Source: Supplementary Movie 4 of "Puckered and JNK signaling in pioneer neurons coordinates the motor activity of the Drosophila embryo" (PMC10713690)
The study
The authors alter JNK pathway activity in small sets of early-born neurons of the Drosophila embryonic ventral nerve cord and examine nerve cord structure, neuron properties and embryo movement.

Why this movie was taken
It belongs to the live imaging of axonal transport in the medial part of the intersegmental nerve of intact stage 17 embryos, mounted laterally in oil. GFP-tagged synaptotagmin (synaptic vesicles) or mitochondrial GFP was expressed in motoneurons (aCC/RP2 or VUM). Which marker, which neurons, and whether the upper and lower strips are different genotypes (control, or with constitutively active JNKK, HepCA) are not stated. Left: GFP signal in false colour, apparently dark purple for dim to yellow for bright. Right: apparently the same strips in grey, with coloured spots and lines that appear to mark tracked particles and their paths. Single-plane confocal; the methods give 1.11 s scans, 1 s intervals and 90 cycles. No clock is printed; the scale bar length is not stated.

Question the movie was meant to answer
Do labelled particles move along these axons, and if so in which directions, how fast and how continuously?

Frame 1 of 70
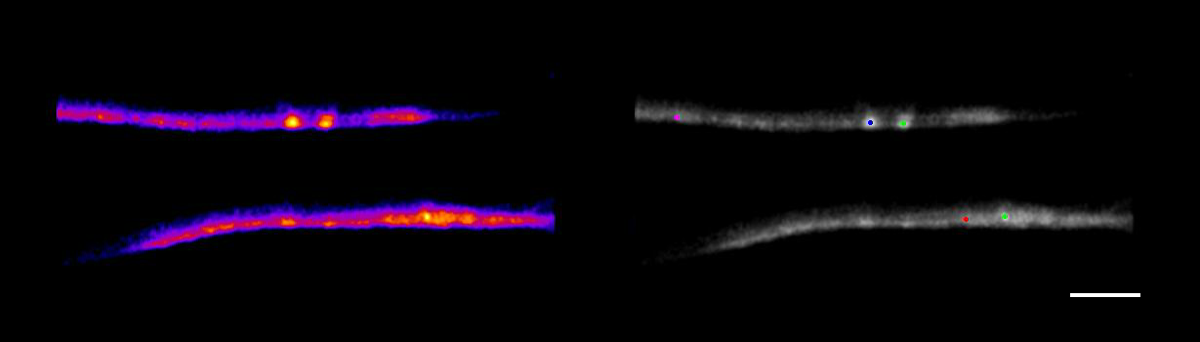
Each strip is a stretch of intersegmental nerve in an intact late embryo, where a few motor axons run from the ventral nerve cord toward body-wall muscles. These axons depend on supply from distant cell bodies. In established Drosophila axons microtubules point plus-end outward (PMC4739764), so kinesins carry synaptic vesicle precursors and mitochondria toward the terminal while dynein returns cargo to the soma. Mitochondria also pause and dock where ATP or calcium buffering is needed. In fly larval motor axons, JNK activity helps keep neuropeptide vesicles moving: dominant-negative JNK raises the static share and constitutively active Hep lowers it in young larvae (PMC12772503). The experiment therefore asks whether particles here move, which way, how fast and how steadily.

At the start, GFP-tagged cargo is unevenly distributed. The upper nerve holds two compact, intense accumulations close together over a dimmer continuous axonal signal, and the lower nerve has a broader enriched stretch with one brightest focus. The large spots could be single mitochondria or clustered vesicles, because the marker is not stated; the signal between them is probably many unresolved carriers. Three particles are marked in the upper nerve and two in the lower, none yet with a visible path, so motion and direction remain unknown, as does which end faces the cord. The fading ends probably reflect axons leaving the single focal plane, rather than cargo depletion.

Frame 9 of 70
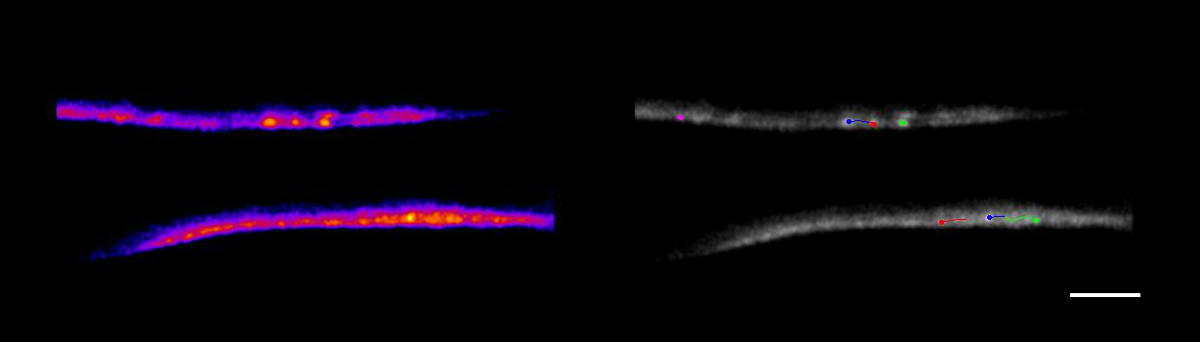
Motors are now moving cargo both ways along these axons, with some particles holding still beside moving ones. In the upper nerve, the brightest accumulation first stretches and dims, then resolves into two: the larger part runs about a third of a scale bar one way, while a smaller part stays near the original site, edging the other way. Its bright neighbour and the particle near the far end barely shift, which argues against whole-nerve drift. The accumulation was therefore probably two or more overlapping carriers separating, though mitochondrial fission is possible if the marker is mitochondrial.

The lower nerve shows the same divergence: two tracks leave the brightest focus in opposite directions, and a third particle travels alongside one of them. All this movement falls in the last three frame steps, because the first six frames repeat one still image, so the apparent initial rest is not a biological pause. The moving particles mostly gain a tenth to a fifth of a scale bar per step, as expected for short motor-driven runs. Opposite directions suggest kinesin and dynein both work here, but which run is anterograde remains unknown.

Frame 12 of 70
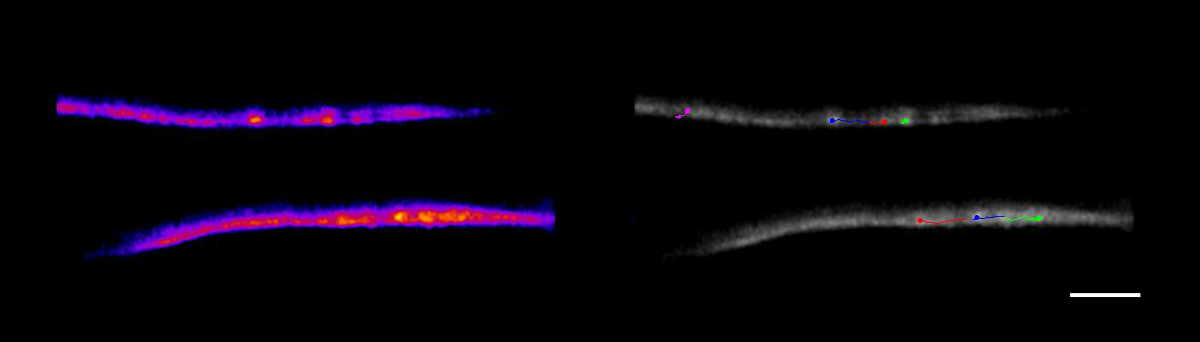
The carriers are switching between runs and pauses independently, which is the stop-and-go behaviour expected when motors engage and release, or oppose each other on the same cargo. In the upper nerve, the large carrier travels about another quarter of a scale bar, then stalls. The smaller part that separated from it creeps steadily the other way, closing on the nearly stationary bright accumulation. The far-end particle reverses, but all four tracked particles shift the same way in the last step, so part of that displacement is probably slight tissue movement.

In the lower nerve, the brightest focus is itself cargo: it jumps about a quarter of a scale bar in one step, slips back slightly and stops. The carrier ahead of it keeps going in the same direction, so that pause is local rather than a nerve-wide halt. The third tracked particle goes back and forth with little net gain, which could be motor competition or mistracking among crowded carriers.

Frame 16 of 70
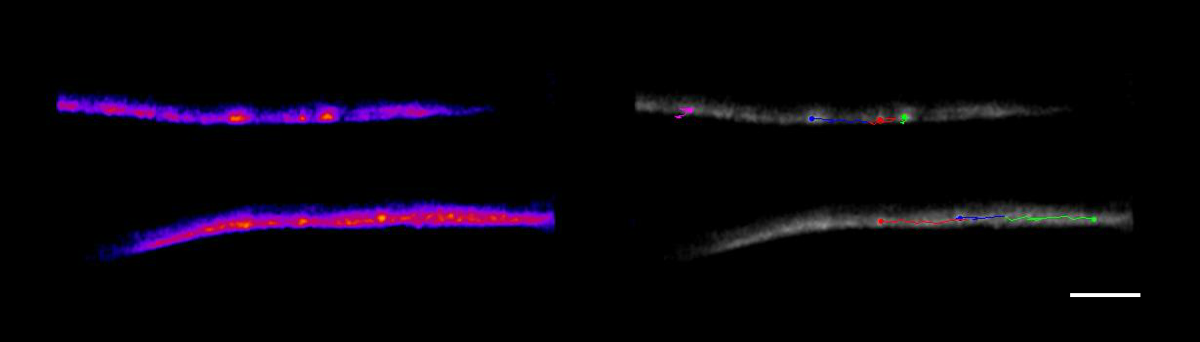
The carriers resume or reverse their runs individually, so the earlier stalls were pauses and not permanent docking. In the upper nerve, the small carrier reaches the edge of the bright stationary accumulation, stays resolved from it, then turns back by about a quarter of a scale bar in two frames. This suggests a change in which motors dominate on that cargo, with no sign of fusion. The large carrier restarts in its original direction while the accumulation barely moves, so tissue drift cannot explain these runs.

In the lower nerve, the leading carrier pauses for one step, then runs over half a scale bar. The brightest focus follows, then slips back and stalls; its dimming may be only a focus change. The third particle, previously oscillating, now makes a sustained run the opposite way, about three quarters of a scale bar. That favours motor competition resolved toward one direction, although its large first step could still be a tracking switch.

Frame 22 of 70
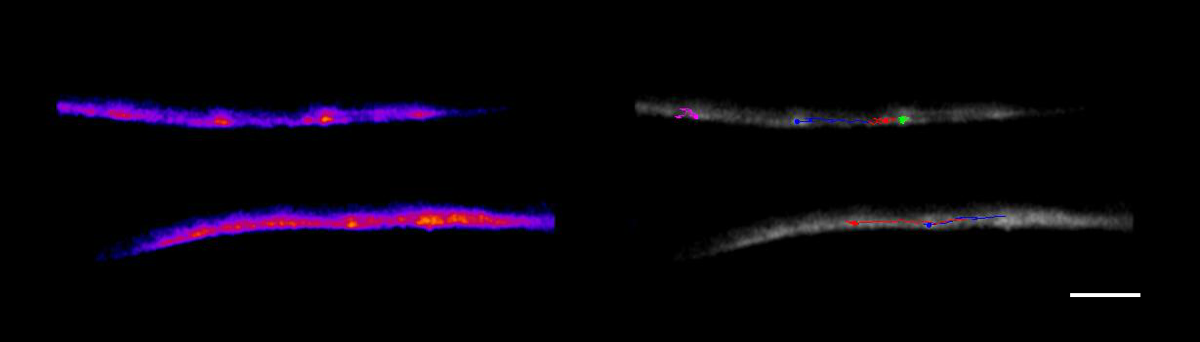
Carriers run, stall and turn independently. In the lower nerve, the brightest focus and the carrier ahead of it both run the same way in the first two frame steps, by nearly half and about a third of a scale bar, then gain little. For the leading carrier this ends a run that had already lasted several steps, so runs here are not confined to a step or two. The third particle's mark advances the opposite way in those same steps, although its focus is faint; opposing motors rather than drift probably act. Its track then ends before the imaged end of the nerve, probably because it left focus or could no longer be resolved.

The stretch these carriers left brightens and shows several foci. Untracked cargo may be gathering there, though a small focus shift could do the same.

In the upper nerve, the large carrier jitters in place, then resumes its original direction late, by about a fifth of a scale bar. The small carrier extends its reversal for one step, then turns again and creeps back toward the stationary accumulation by nearly a fifth of a scale bar in small, steady steps. Slow, persistent creep like this could be weak motor engagement. The accumulation stays put through all of this, consistent with anchored or motor-stalled cargo.

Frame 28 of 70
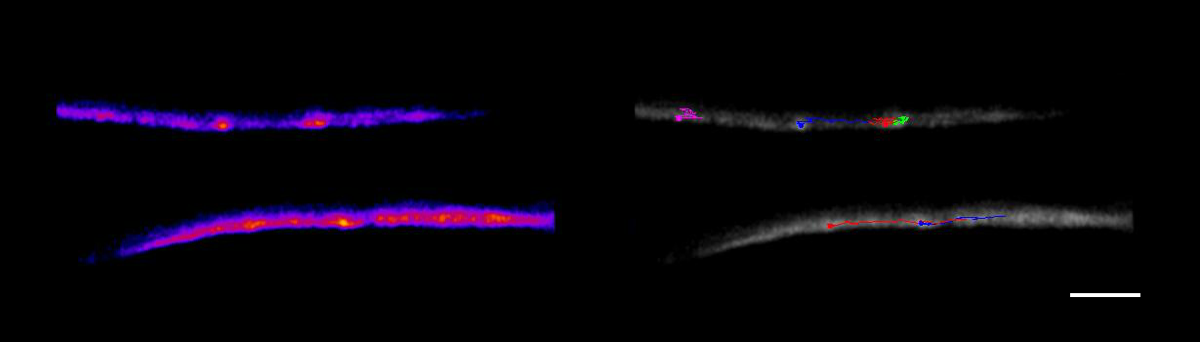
Most tracked cargo is now held in place, with only one clear run, so these axons' carriers spend much of their time paused even where motors can move them. In the lower nerve, the leading carrier gains over a quarter of a scale bar in two steps, continuing in its original direction, then jitters on the spot. The brightest focus behind it creeps only about a tenth of a scale bar, perhaps through brief motor engagement or tethering.

The crowded stretch they left fluctuates, then spreads into a row of smaller foci. This weakens my earlier suggestion that cargo was gathering there; carriers passing through, or focus changes, fit better.

In the upper nerve, the large carrier holds position. The small carrier finishes its slow approach and briefly merges with the accumulation, then backs off by about a tenth of a scale bar until the two are separate foci again. The accumulation then shifts slightly toward it, and by the end the two nearly overlap as one broad spot. Because the large carrier does not shift, whole-nerve drift is unlikely, but local bending remains possible. Overlap below the resolution limit is enough to explain the merging, without fusion.

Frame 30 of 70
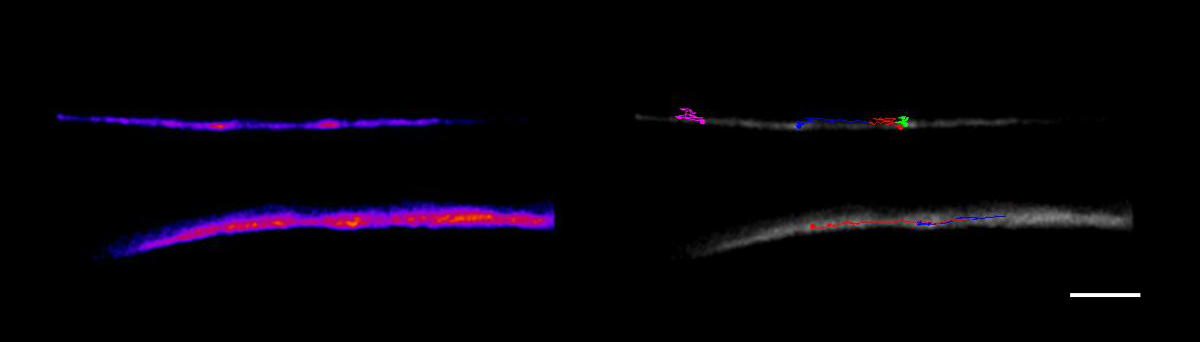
Runs and pauses continue side by side. In the lower nerve, the leading carrier again gains about a quarter of a scale bar in its original direction, mostly in the first step, while the brightest focus behind it only jitters. The leading carrier's motors are therefore engaged locally while its neighbour stays paused or tethered. Its bright signal briefly lies ahead of the marked position, so its exact speed is uncertain.

In the upper nerve, the small carrier creeps about a fifth of a scale bar to meet the accumulation, and the two can no longer be separated. They could be docked, passing or simply overlapping. The large carrier holds still.

The whole upper nerve then narrows and dims within one frame. The large carrier and the accumulation keep their spacing, which argues against stretching, so the nerve probably shifted relative to focus. The far-end particle's sudden jump of a third of a scale bar coincides with this and could be a tracking switch.

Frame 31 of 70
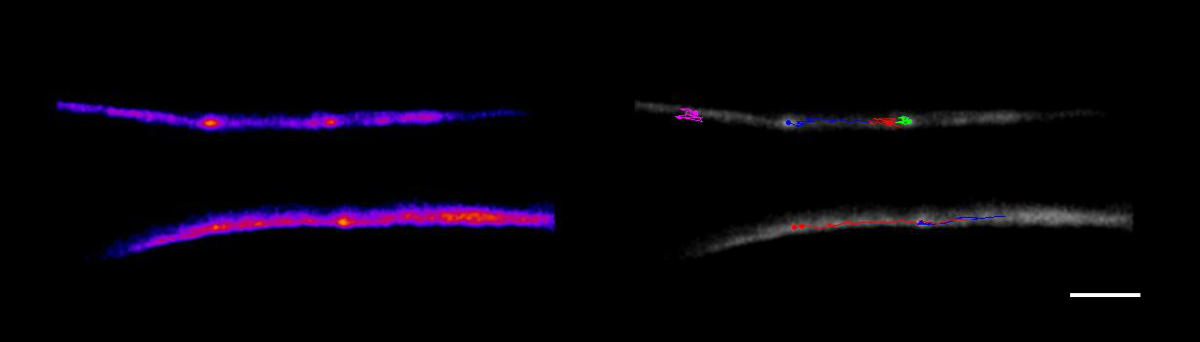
The lower nerve's leading carrier is still in a run, gaining about another quarter of a scale bar in its original direction in this single step. Its compact spot now coincides with the tracked position. The focus behind it sharpens into one bright point but hardly moves, so it remains paused or tethered while its neighbour's motors stay engaged.

The upper nerve regains its width and brightness at once, supporting a brief focus shift rather than cargo loss. Its far end also swings sideways, leaving a slight bend at the large carrier, probably because embryo movement displaced the tissue. The large carrier ends about a sixth of a scale bar farther from the accumulation. The far-end particle moves the same way, undoing part of its previous jump, so local tissue displacement could explain both; a short motor run is possible for the large carrier. The small carrier reappears as a weak focus about a quarter of a scale bar from the accumulation, so their merged spot was overlap or brief contact, not fusion.

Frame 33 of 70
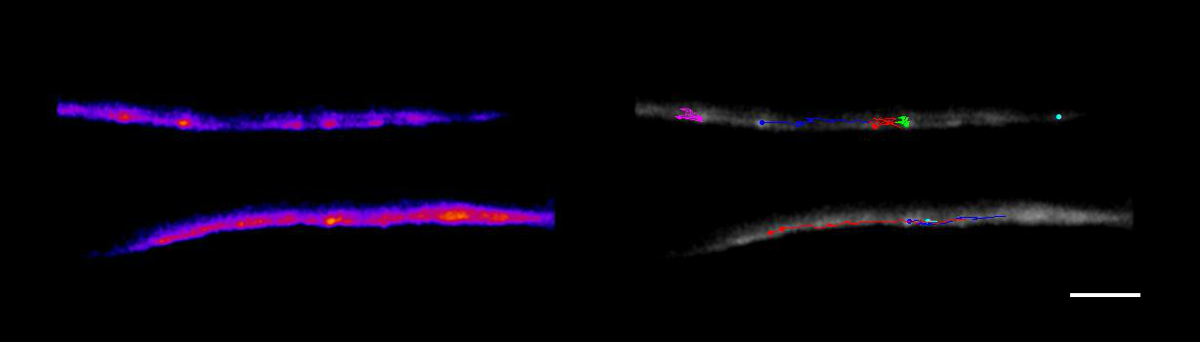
The large carrier in the upper nerve is in a genuine motor-driven run. It gains almost two fifths of a scale bar over two steps in its original direction, while the bright accumulation stays put. This makes tissue displacement a less likely explanation for its previous step. Toward the far end, a compact focus brightens and edges the opposite way. It is probably the tracked particle coming into better focus.

The small carrier keeps backing away from the accumulation, by about another fifth of a scale bar, and the two are now clearly distinct foci nearly half a scale bar apart.

In the lower nerve, the leading carrier advances first. Then it, the brightest focus and a newly tracked neighbour all shift the same way by roughly an eighth of a scale bar, so this last step probably includes tissue movement. A bright spot now lies well ahead of the leading carrier's marked position, but that stretch has been bright before, so it is more likely standing cargo than the carrier itself.

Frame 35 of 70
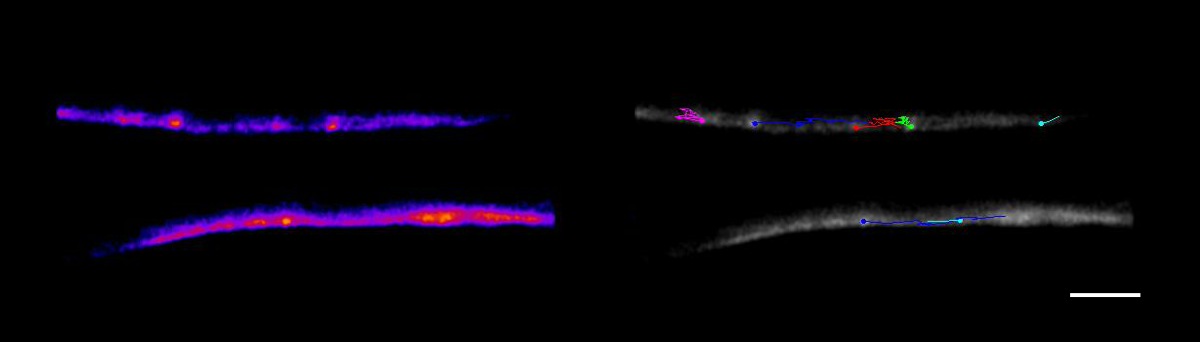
The lower nerve's brightest focus comes off its pause and makes a steady run, gaining about a third of a scale bar in each step in its original direction. The rest of the nerve stays in place, so this is transport rather than drift, and the focus had been held reversibly, not docked. Its newly tracked neighbour is marked as leaving the other way, by nearly half a scale bar, mostly in the second step. No separate focus stands out at that mark, so an opposing run beside it is possible but not established. The leading carrier gains another quarter of a scale bar, and its track then ends in the bright stretch near where the nerve fades, probably because it could no longer be resolved there.

In the upper nerve, the small carrier now sustains its reversal, moving about a quarter of a scale bar farther from the accumulation, which barely shifts. The large carrier advances one step and stalls. At the opposite end, a newly tracked dim particle travels a similar distance toward the accumulation, though nerve movement near the focal edge could contribute.

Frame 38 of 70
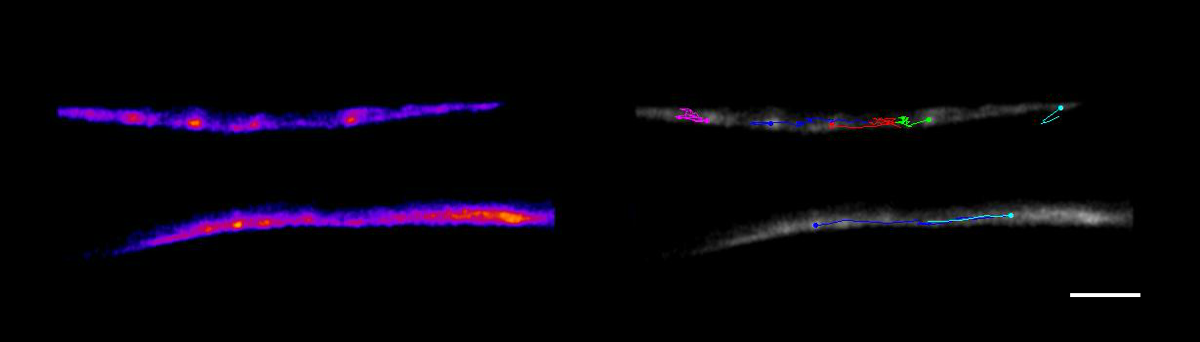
Motors keep the lower nerve's brightest focus running: it covers about 0.7 of a scale bar over three steps, slowing in the last. The mark on its former neighbour covers a similar distance the opposite way, with a slower middle step, but no distinct focus travels with it, so that run remains uncertain. Better visible evidence for movement in that direction comes from the bright enriched patch ahead of it, which breaks up while its peak shifts about one scale bar the same way, probably because a group of carriers is moving, though focus changes could redistribute the signal.

The upper nerve itself moves in the last step: the large carrier, accumulation and both end particles shift together by about a fifth to a quarter of a scale bar, and one end tilts, probably through embryo movement. The small carrier barely joins this shift, so it is still travelling the opposite way relative to the nerve, gaining roughly a fifth of a scale bar per step. The dim end particle now simply follows the tissue, which weakens my earlier suggestion of independent transport.

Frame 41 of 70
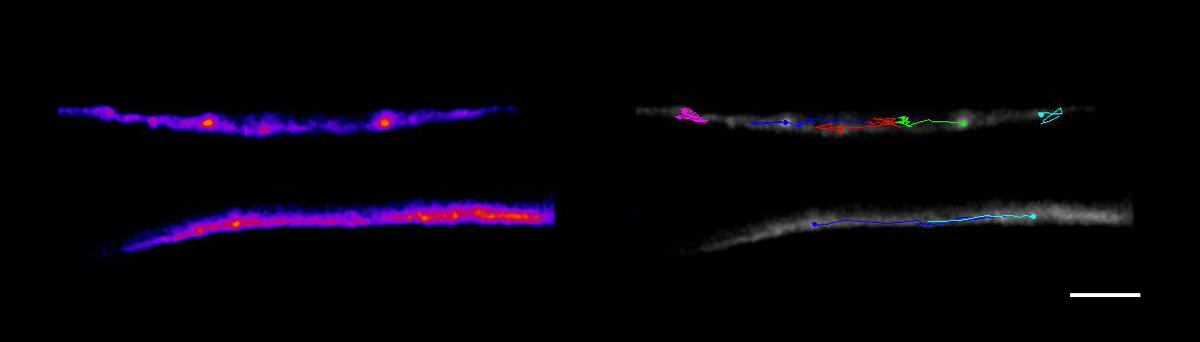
The lower nerve's brightest focus ends its long run and now stays within about a twentieth of a scale bar, so its motors have probably disengaged, or been balanced or tethered. The mark on its former neighbour continues the opposite way, gaining about a third of a scale bar in uneven steps, still without a focus that stands out from the crowded signal. The enriched patch spreads back into several foci and its single peak stops advancing and fades, so the group of carriers I suggested either stalled or was only briefly in focus.

In the upper nerve, the small carrier first runs a quarter of a scale bar farther from the nearly stationary accumulation. It then turns back, but the two keep almost constant spacing while moving together by about two fifths of a scale bar. That is probably tissue movement rather than motor reversal, since the nerve also bends near its far end. The large carrier follows less far, so local stretch or its own transport may contribute. The far-end particle's opposite jump could be a tracking switch between neighbouring foci.

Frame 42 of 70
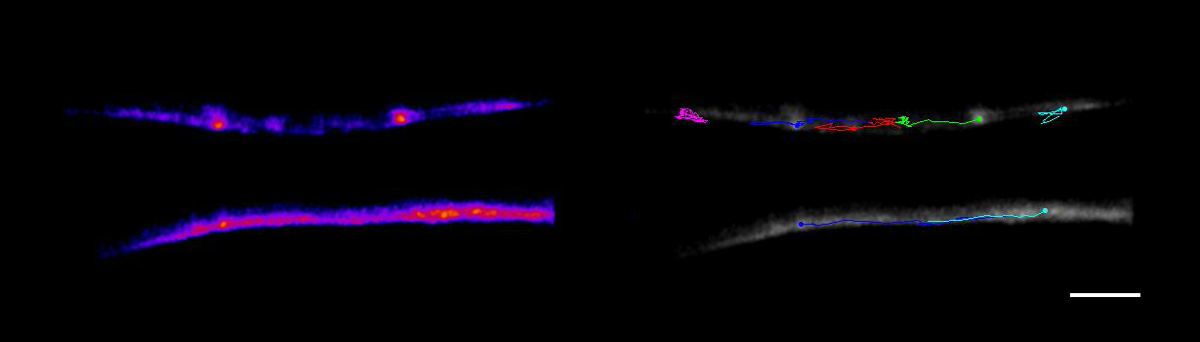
The embryo is moving the upper nerve itself, so this step says little about transport there. The large carrier, small carrier and accumulation all shift the same way by about a sixth to a quarter of a scale bar, continuing the earlier movement. This supports tissue displacement over motor reversal for the small carrier. The dim end particle moves about a third of a scale bar with them. The far end dims and its foci blur and shift along, while the middle becomes patchy, most likely because parts of the nerve left the focal plane rather than lost cargo.

In the lower nerve, the brightest focus resumes its original direction after its stall, gaining about a fifth of a scale bar, so the stall was another reversible pause. The mark on its former neighbour gains a similar distance the other way, but the crowded signal there shows no focus that clearly moves with it. A weaker focus just ahead of the brightest one fades, through travel or focus change, and the enriched patch sharpens into separate foci without clear net movement.

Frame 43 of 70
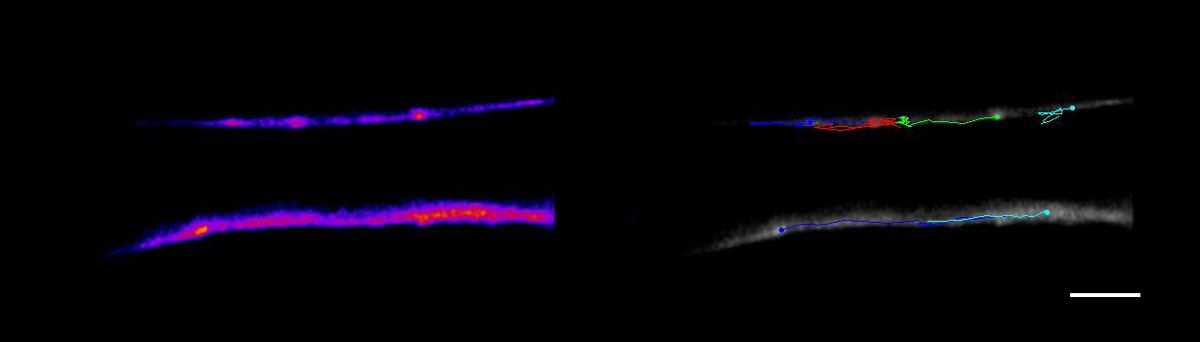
The embryo is still displacing the upper nerve, so its particle shifts are mostly passive. The large carrier, small carrier and accumulation all move another fifth to a quarter of a scale bar or so in the same direction, and the dim end particle follows by less. Meanwhile the nerve narrows and its far end fades, ending the far-end particle's track. This resembles the earlier brief focus loss, so the accumulation's dimming and that particle's disappearance probably reflect tissue leaving the focal plane rather than cargo leaving. The small carrier sharpens into a distinct focus, still separate from the accumulation.

In the lower nerve, motors keep driving the brightest focus, which gains about another quarter of a scale bar in its original direction and appears elongated, perhaps from movement during the scan or an overlapping carrier. The mark on its former neighbour almost stops, though without a resolved focus this cannot be called a pause. The enriched patch blurs from discrete foci into a broader band, with no clear net transport.

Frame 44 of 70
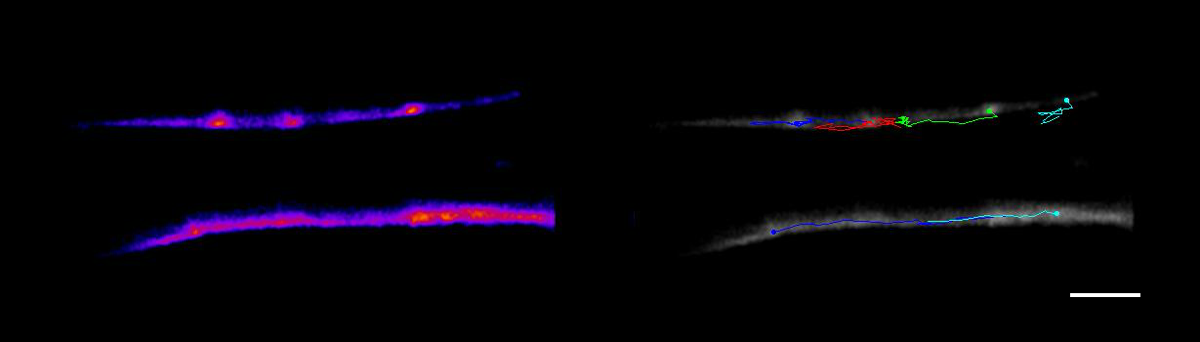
The upper nerve comes back into focus, and its cargo returns with it. The three bright foci sharpen and the stretch that faded last step regains signal, so that fading was not cargo leaving. The opposite end now thins and shortens, which suggests the embryo is tilting the nerve through the focal plane. The foci and the dim end particle all shift the same way, mostly by about a tenth of a scale bar. The focus nearest the recovered end moves about twice as far, so local stretch, uneven tissue movement or a short motor run could add to its displacement.

In the lower nerve, the brightest focus slows to about a tenth of a scale bar in its original direction and dims, so its motors are probably still engaged but weakly. The mark on its former neighbour restarts the other way by a similar distance, too small a step to establish transport in crowded signal. The enriched patch resolves into separate foci again, showing no clear net movement.

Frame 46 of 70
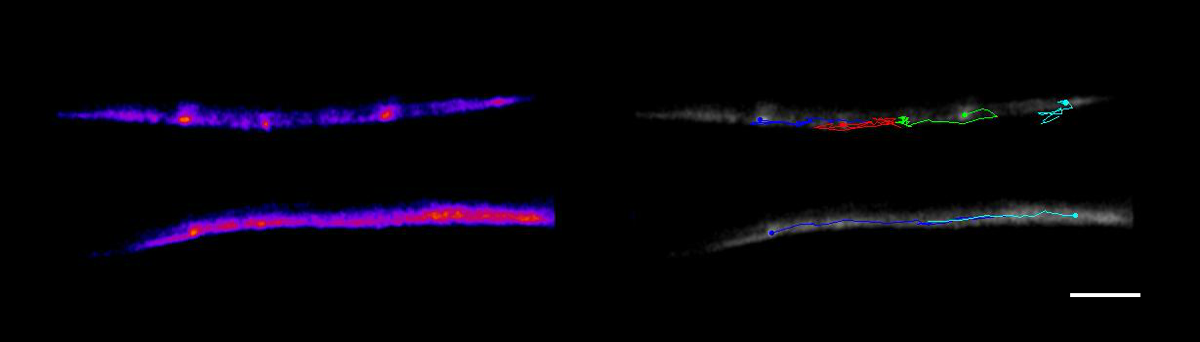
The embryo is letting the upper nerve slide back, so its cargo again rides mostly with the tissue. The large carrier, small carrier and accumulation all return toward their earlier positions, by about a third to half of a scale bar over two steps. The small carrier and accumulation keep constant spacing, as expected for passive movement, and this extends a reversal that had already begun in the previous small step. The large carrier gains about a sixth of a scale bar on them, through stretch or a motor run. The thinned far end shortens further, then recovers its length and a bright focus in one step, which supports focal tilt over cargo loss.

The lower nerve shows little tissue movement. The brightest focus stalls. The mark on its former neighbour gains about a quarter of a scale bar the other way, still inside crowded signal where no focus can be followed with it. Between them, an untracked focus becomes distinct and apparently moves a similar distance in the direction the brightest focus had been running, so it may be another carrier following behind. The enriched patch loses its bright near edge, through departing cargo or focus change.

